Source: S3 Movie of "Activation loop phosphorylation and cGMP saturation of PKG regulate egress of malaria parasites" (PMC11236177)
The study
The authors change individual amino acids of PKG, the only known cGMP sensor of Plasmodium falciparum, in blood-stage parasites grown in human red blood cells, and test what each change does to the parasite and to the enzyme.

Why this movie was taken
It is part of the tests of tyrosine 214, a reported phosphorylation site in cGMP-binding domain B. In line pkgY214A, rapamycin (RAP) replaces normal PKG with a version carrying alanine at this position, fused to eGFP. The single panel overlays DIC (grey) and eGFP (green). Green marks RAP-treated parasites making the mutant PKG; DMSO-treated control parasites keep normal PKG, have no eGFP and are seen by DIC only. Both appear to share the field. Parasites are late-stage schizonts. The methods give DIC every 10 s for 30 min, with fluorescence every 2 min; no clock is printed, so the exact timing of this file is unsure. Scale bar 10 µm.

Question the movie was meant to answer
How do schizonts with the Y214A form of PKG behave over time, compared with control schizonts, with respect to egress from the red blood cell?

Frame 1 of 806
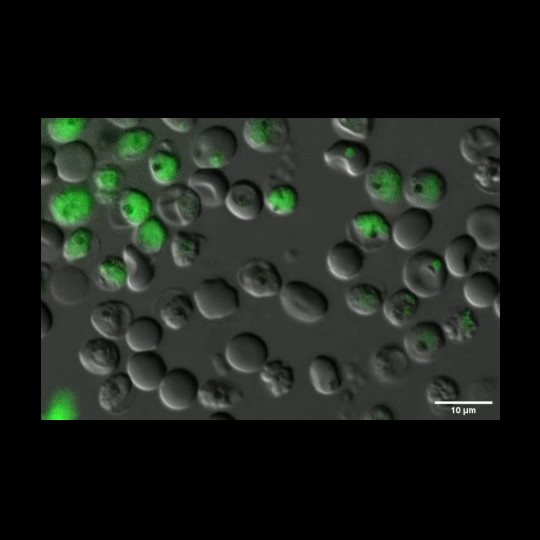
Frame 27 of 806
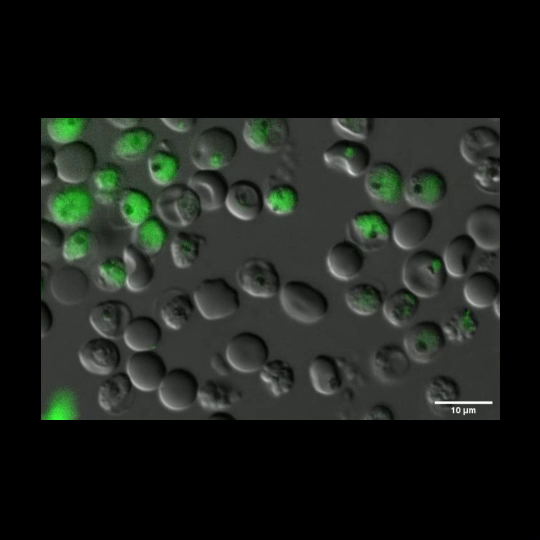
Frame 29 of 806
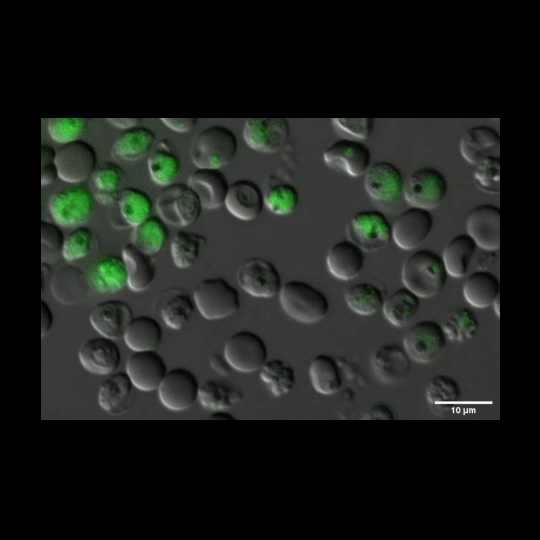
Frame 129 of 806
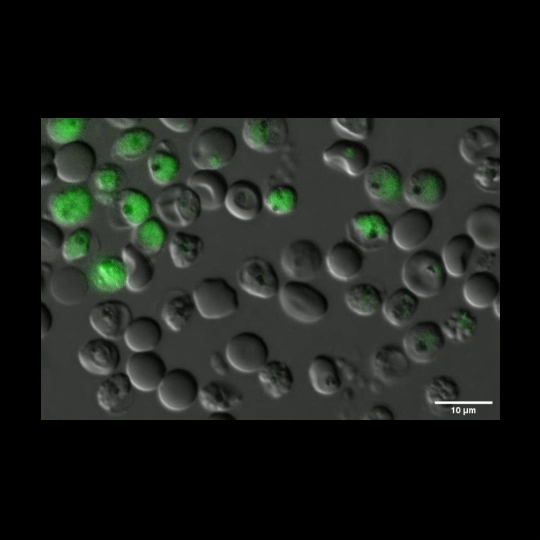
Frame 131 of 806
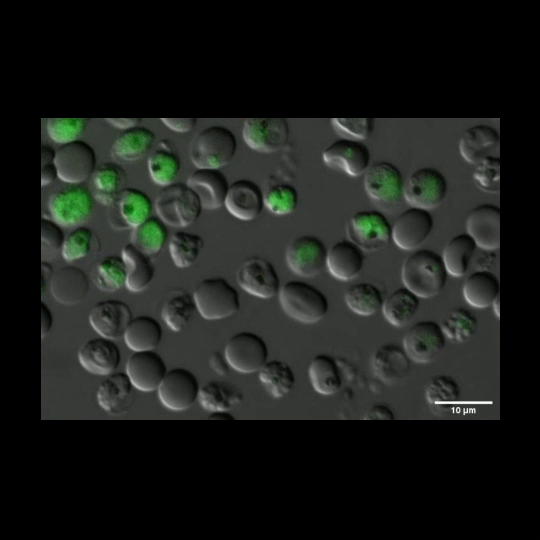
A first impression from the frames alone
The weak signal of the first burster is not evident in its released merozoites. Seen: this schizont carries a faint central signal around its pigment from frame 1, and its scattered merozoites show no evident eGFP at 230 or later, although fluorescence is renewed repeatedly. Established: a protein of the parasite cytoplasm should be shared among daughter merozoites. Inference: the signal could be autofluorescence of pigment or residual body, making the parasite a true control, or weak mutant PKG diluted below detection once the merozoites spread. This one cell decides whether the field contains a possible Y214A egress, and weak signal in other cells raises the same doubt.

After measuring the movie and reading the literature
Faint green cell bursts; its merozoites look unlabelled
The first parasite to burst carried a faint green centre that is gone after bursting, but the signal was already fading towards the display floor, so the movie cannot tell a normal control parasite with stray glow from a weakly labelled mutant.

The decisive tests, raw fluorescence, a DMSO-only fluorescence control and the genotype of this cell, cannot be run on published overlays. What follows decides only whether the movie can answer the question. It cannot.

Schizonts carrying mutant Y214A PKG should glow green and stay trapped; controls should be dark and burst. In this field 12 of 12 broadly green schizonts stayed intact. The first schizont to burst, however, has a faint green centre. Its peak is 30, 16 and 10 display units in the three fluorescence blocks before rupture, then 0.8 (1.5 in a wider window), and its merozoites look no brighter than signal-free boxes. Rupture is at frames 213-215, but green is refreshed only about every 100 file frames, so green at 215-227 is stale and 229 is the first true test.

The loss is real but says little. The signal was already fading, and another weak cell lost its spot before it burst. The display clips the background flat. In the S1 control, 3 of 3 traced PKG-eGFP schizonts kept only 0.28-0.33 of their peak on release, while intact neighbours kept 0.89-1.07. With the fading seen in similar intact cells, a true weak mutant should show 1.3-2.5 units before further clipping, close to what is seen and to noise of up to 1.15. Fading alone predicts 4.6-7.5, so rupture or spreading does contribute.

Five weakly green schizonts in S6 and S7 behave similarly; S2 gave none. In S6, three fall to 0.2, 0.4 and 3.7, but one of five intact weak cells also vanished and another halved. Dilution explains the S6 losses only if the hidden floor is about 12-22 units. In S7, one spot outlived rupture as a dot and the other left a faint diffuse patch.

My best guess is a normal-PKG parasite with stray green (55%). Against it, this burster was brighter than the other 4 followed (30 against 0.1-9.6), and automatic pigment co-location failed. A weak mutant that egressed remains possible (30%), although the paper's growth and SERA5 data show strong impairment (Fig 1C,F). The source of the weak light is untested.

The passages and figures I read (Fig 1, S1, S2, S5) do not report this cell class. The nearest earlier paper, PMC7081069, describes the same kind of mixed movie without it in the passages read. What remains is a caution: faint green should not be used alone to call genotype here.

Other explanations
1. Weak Y214A PKG-eGFP parasite that egressed and diluted below detection, about 30%. For: in 3 of 3 S1 control schizonts traced, real PKG-eGFP merozoites kept only 0.28-0.33 of the peak; with fading this predicts 1.3-2.5 here before clipping, overlapping the 0.8-1.5 seen and near control noise. Its starting brightness also fits. Against: 0 of 12 broad-green schizonts ruptured; Fig 1C,F show growth arrest and little SERA5 release without zaprinast. S6 is a mixed test: its 3 weak bursters should have shown 9-17 units and showed 0.2, 0.4 and 3.7, so dilution works there only if the hidden display floor is about 12-22 units; that floor is unknown.
2. Light from the bright neighbour, about 10%. For: early haze at upper left. Against: a separate local peak inside the cell.
3. Late or incomplete excision with normal PKG carried over, about 5%. Untested.

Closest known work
Nearest: PMC7081069 (passages opened), an earlier PKG allelic-replacement study. Same: mixed DMSO and RAP movie, its legend says DMSO parasites egress and PKGmut_GFP schizonts do not. Different: phosphosite mutant; no weakly green burster in the passages read. 
PMC11236177 (source, opened): same movie, not discussed. 
PMC11853592 (passages opened): infected-cell autofluorescence in bulk with UV excitation; not single schizonts in an eGFP channel. 
PMC10974218 (passage opened): the haemozoin-containing vacuole enters a residual body released at rupture; fluorescence not measured. 
Left as new: only a caution on reading faint green in these overlays; no new biology is shown.

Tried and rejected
- Compact shape as proof of autofluorescence: clipping would also produce it.
- Automatic pigment co-location: came out against it and is unreliable.
- Fading rate as discriminator: peak loss is roughly additive, about 46 units in a bright (122 to 76) and a mid (59 to 13) cell, so weak cells vanish earlier whatever the fluor.
- S6 as proof that rupture removes the signal: 4 of 5 intact weak cells kept a visible spot, but (504,479) fell 61.8 to 32.6 and (993,313) fell 23.1 to 1.4 while intact.
- Green on moving merozoites at 215-227: stale overlay.
- Rosette at (462,323), peak 51 to 5: already a rosette early on, egress not seen, undecidable.

